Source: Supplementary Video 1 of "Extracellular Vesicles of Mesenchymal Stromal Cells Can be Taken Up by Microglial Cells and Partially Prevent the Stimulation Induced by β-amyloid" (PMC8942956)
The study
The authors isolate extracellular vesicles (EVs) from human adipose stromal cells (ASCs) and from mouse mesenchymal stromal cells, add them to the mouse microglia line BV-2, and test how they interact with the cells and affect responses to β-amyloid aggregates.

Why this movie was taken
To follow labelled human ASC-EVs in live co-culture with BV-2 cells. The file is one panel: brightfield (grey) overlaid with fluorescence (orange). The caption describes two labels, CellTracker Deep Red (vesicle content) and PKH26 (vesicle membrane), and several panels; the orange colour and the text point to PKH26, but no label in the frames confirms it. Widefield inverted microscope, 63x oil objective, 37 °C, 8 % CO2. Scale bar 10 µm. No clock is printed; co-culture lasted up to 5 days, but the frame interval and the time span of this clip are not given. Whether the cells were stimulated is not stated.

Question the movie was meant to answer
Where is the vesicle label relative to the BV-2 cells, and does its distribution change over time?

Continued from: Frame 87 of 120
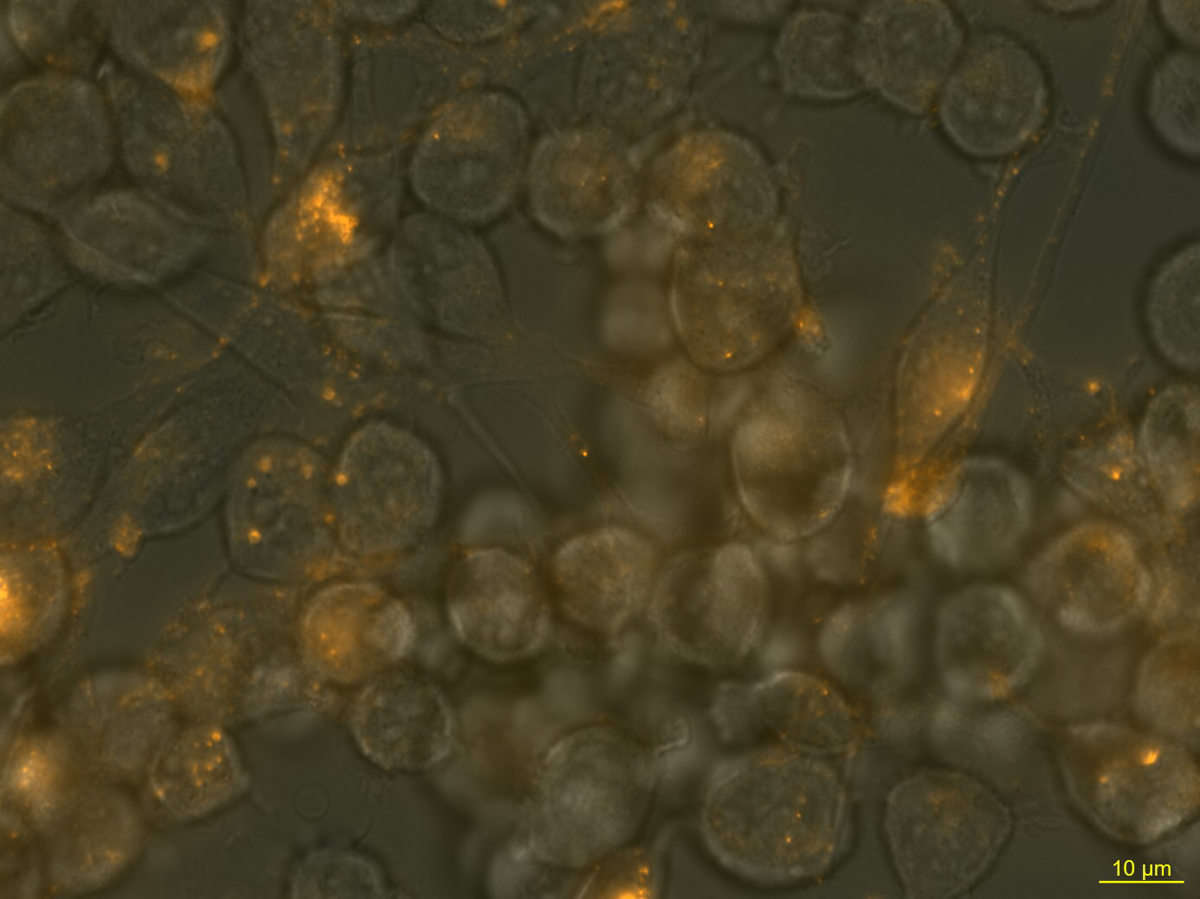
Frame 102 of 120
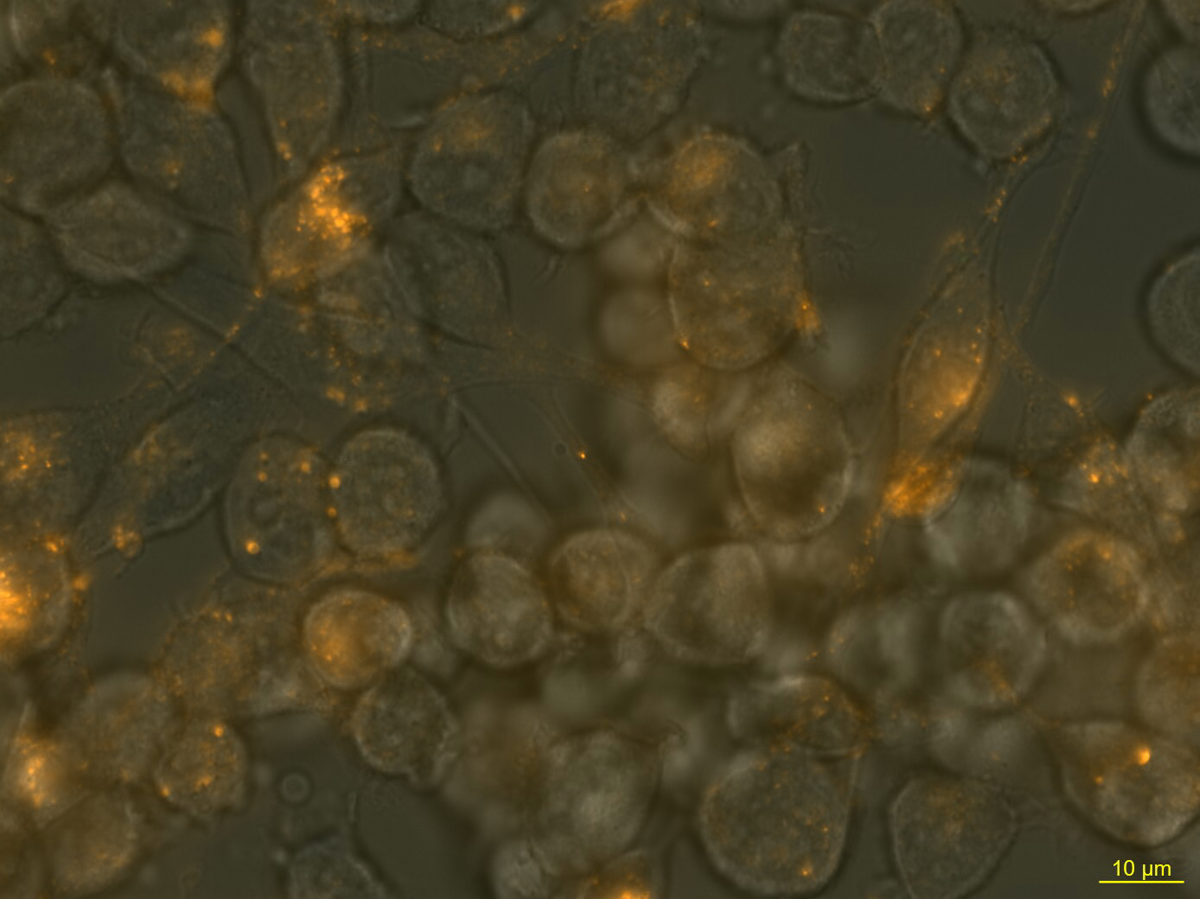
The BV-2 cells keep shifting the label they hold, and some of that shift is now whole-cell movement rather than vesicle traffic. Beside the spindle-shaped cell, a punctum on a neighbour's thin process and the bright body inside that neighbour both move about 2.5–3 µm toward the spindle-shaped cell, gradually and mostly early. Their parallel paths suggest that the cell is moving or remodelling and carrying its compartments along.

At the other cell contact, the upper boundary punctum moves back about 1 µm, mostly late, and the pair closes to about 3.5 µm. The upper one stays at the rounded neighbour's edge, so uptake into that cell gains no support. The lower punctum brightens again, which favours focus over label loss for its earlier dimming.

In the cell with large round bodies, the upper bodies separate again, while the largest moves about 1.5 µm closer to the lower cell edge. That edge hardly moves, so this compartment travels within the cell rather than being fixed in place. The small rounded cell rounds up and its label redistributes, another reversible change. The heavily loaded cell keeps its store, and open gaps show no clear influx.

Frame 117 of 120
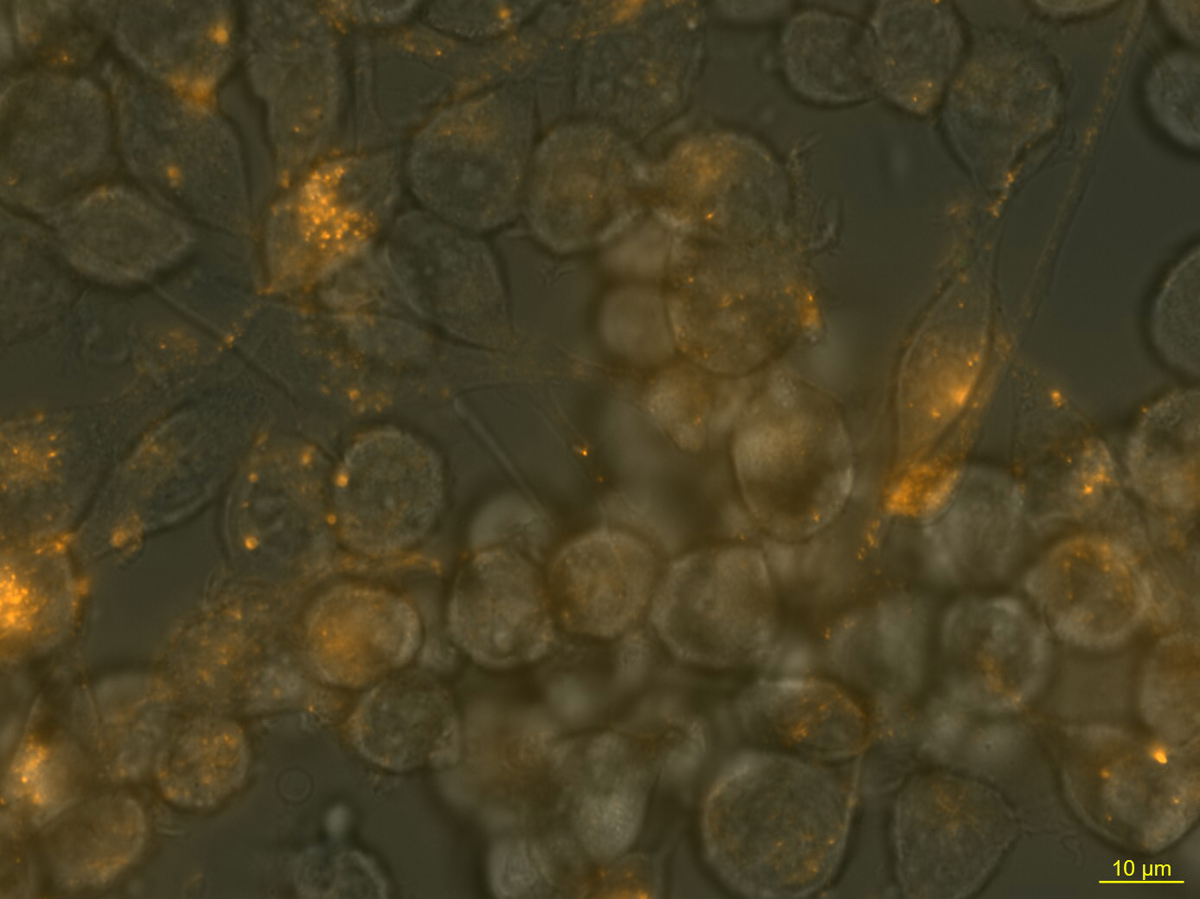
The BV-2 cells keep redistributing label, and the most heavily loaded cell now loosens its store: the mass resolves into many separate puncta, mostly in the second half of the interval. They occupy about the same part of the cell, and the cell's total signal hardly changes, so label is being rearranged locally rather than spread or lost. This fits reversible clustering of endosomes or lysosomes, although a focus shift could help resolve them.

The boundary puncta draw slightly closer, to about 3 µm, then separate to nearly 5 µm late on. The upper one overlaps the inside of the rounded neighbour's edge again, so it may belong to that cell, but overlapping depths still prevent a claim of transfer.

Beside the spindle-shaped cell, the punctum on the neighbour's process advances another 2 µm. The bright body inside that neighbour blurs into a diffuse band and is lost for several frames before a bright body reappears nearby, so its identity is uncertain and its path cannot be compared with the punctum's. At the spindle's far end, a rounded cell tapers into the labelled process. In the gap below the lens-shaped cell, a broad ring-like ruffle about 7 µm across folds and subsides, without visible capture of label.

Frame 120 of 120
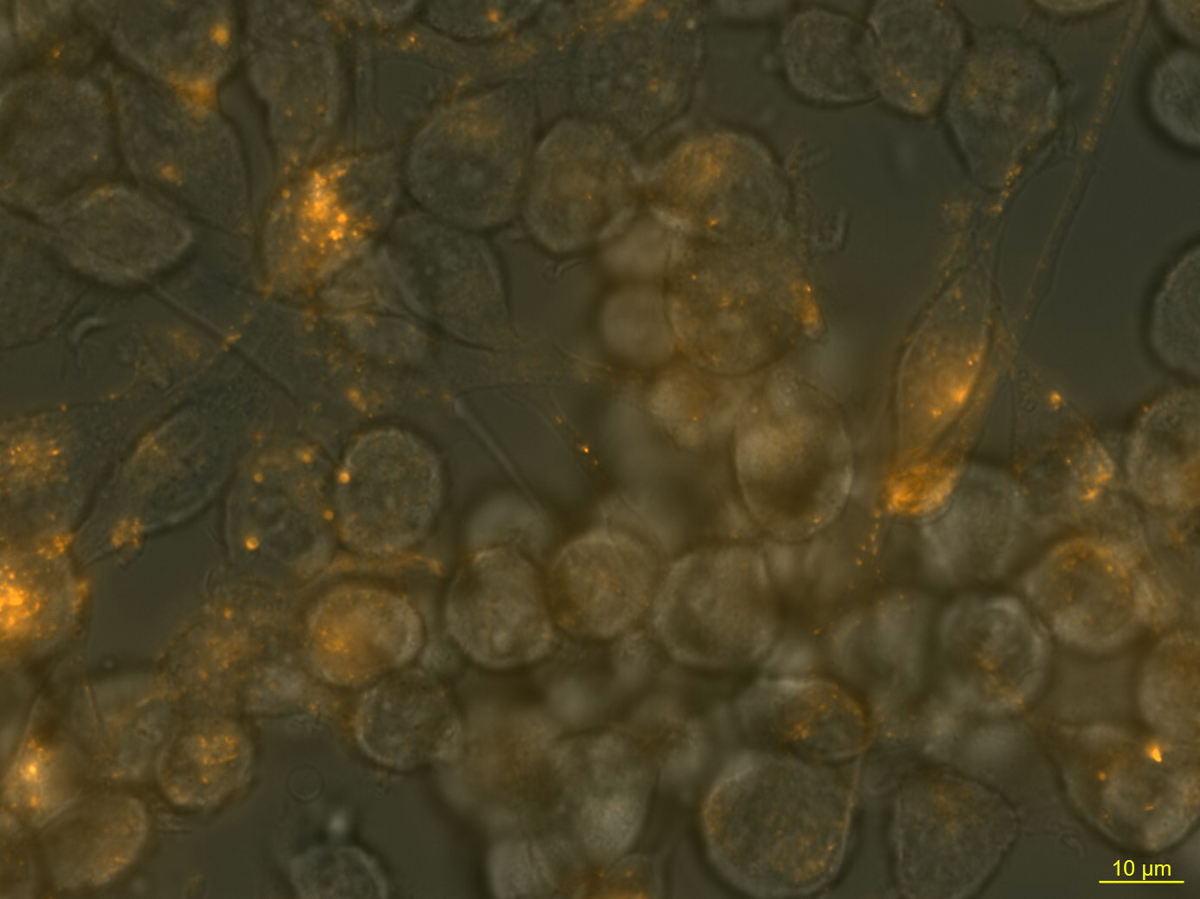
The BV-2 cells end the clip still moving label they already hold, and one punctum now makes the longest run in this part of the culture. In the spread cell beside the gap below the lens-shaped cell, a bright punctum that had stayed within about 1 µm leaves its labelled cluster and, if it is the same one, travels about 8 µm along the cell margin in three frames. Such a sudden directed run after a pause suggests motor-driven transport, although a carrier on the cell surface is not excluded. A curved ruffle rises in the gap beside it, without visible label capture.

In the most heavily loaded cell, many fine puncta give way to fewer, larger bright bodies among smaller ones. Endosomes or lysosomes may be clustering or fusing, but a slight focus change could look the same. The small rounded cell keeps its label spread, with no clear gathering.

The boundary puncta stay nearly 5 µm apart, with the upper one over the rounded neighbour's edge, so transfer remains unproven. The largest body stays put, and the punctum on the process beside the spindle-shaped cell has stopped advancing.

Across the clip, most label remains cell-associated and repeatedly redistributes, which favours mobile internal compartments. Without a membrane or lysosome marker, neither internalization nor the compartments' identity is proven, and the label may no longer mark intact EVs.

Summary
BV-2 microglia are phagocytic. In other phagocytes, captured vesicles typically pass through endosomes toward lysosomes, carried along the cytoskeleton. Here most label, probably PKH26, is already cell-associated at frame 1, so the clip mainly shows what happens after capture. No clock or frame interval is given, so times are frame numbers. The imaging level drops at frame 72 everywhere, so brightness cannot be compared across it.

The clearest transport is in runs: a punctum covers about 6 µm along a long process (frames 4–8), and another about 8 µm along a cell margin (frames 117–120). The most heavily loaded cell gathers scattered puncta into a compact mass by about frame 20, then resolves into separate puncta after frame 72, most clearly by 117; before 72 display saturation exaggerates its compactness. The cell with large round bodies slides about 3.5 µm by frame 60, then stops; its largest body moves about 6 µm over the clip, mostly with the cell, while the upper bodies bunch and separate repeatedly (frames 46–102). The small rounded cell changes shape and reshuffles its label. Two puncta at a cell contact separate from about 1.5 to nearly 6 µm (frames 1–71), narrow to about 3 µm near frame 110 and end nearly 5 µm apart. Runs, pauses and reversals fit endosomes or lysosomes carried by motors, with cell sliding, reshaping and focus contributing.

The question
The movie answers partly. Label is mainly associated with BV-2 cell bodies and processes, very unevenly between cells, while open gaps stay nearly dark (frames 1, 46, 71, 102, 120). Its distribution changes within cells: frames 1, 16 and 117 show gathering and loosening in the loaded cell, frames 46, 71 and 102 show rearranging bodies, and frames 4–8 and 117–120 show directed runs. No clear net influx, loss or transfer between cells is seen; one loaded cell brightens and another fades at the field edge, which probably reflects cells moving in and out of view. Ring-shaped ruffles (frames 27–31, 106–108) resemble macropinocytic ones but capture no visible label. Movement within cell outlines favours internal compartments, but widefield overlap cannot exclude surface label. Initial uptake, the compartments' identity and intact EVs are not demonstrated, because PKH26 can form dye particles that look like labelled EVs [PMC12087298] or move into other membranes, and only one label is visible.

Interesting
First, neighbouring cells carry very different loads throughout (frames 1–120). This could reflect different phagocytic states, unequal exposure or dilution by division. The difference is clear; its cause is not. Sorting high- and low-label cells, then re-exposing them to a second EV colour, would test whether uptake capacity differs.

Second, puncta run in processes and the loaded cell's cluster forms and loosens, which could mean a shifting balance of dynein- and kinesin-driven transport. I am confident in the runs, moderately in the cluster's change, less in the mechanism. Timed confocal z-stacks with LAMP1 and a nuclear marker, plus dynein inhibition or nocodazole, would separate transport from focus or reshaping.

Third, the upper punctum at the cell contact ends over the rounded neighbour's edge (frames 87, 102, 120). It could be surface-bound, already inside that cell, or passing between cells; the two cells also slide against each other early on. Confidence in transfer is low. Co-culturing EV-loaded cells with unloaded cells of a different membrane colour, imaged by confocal with a dye-only control, would test it.

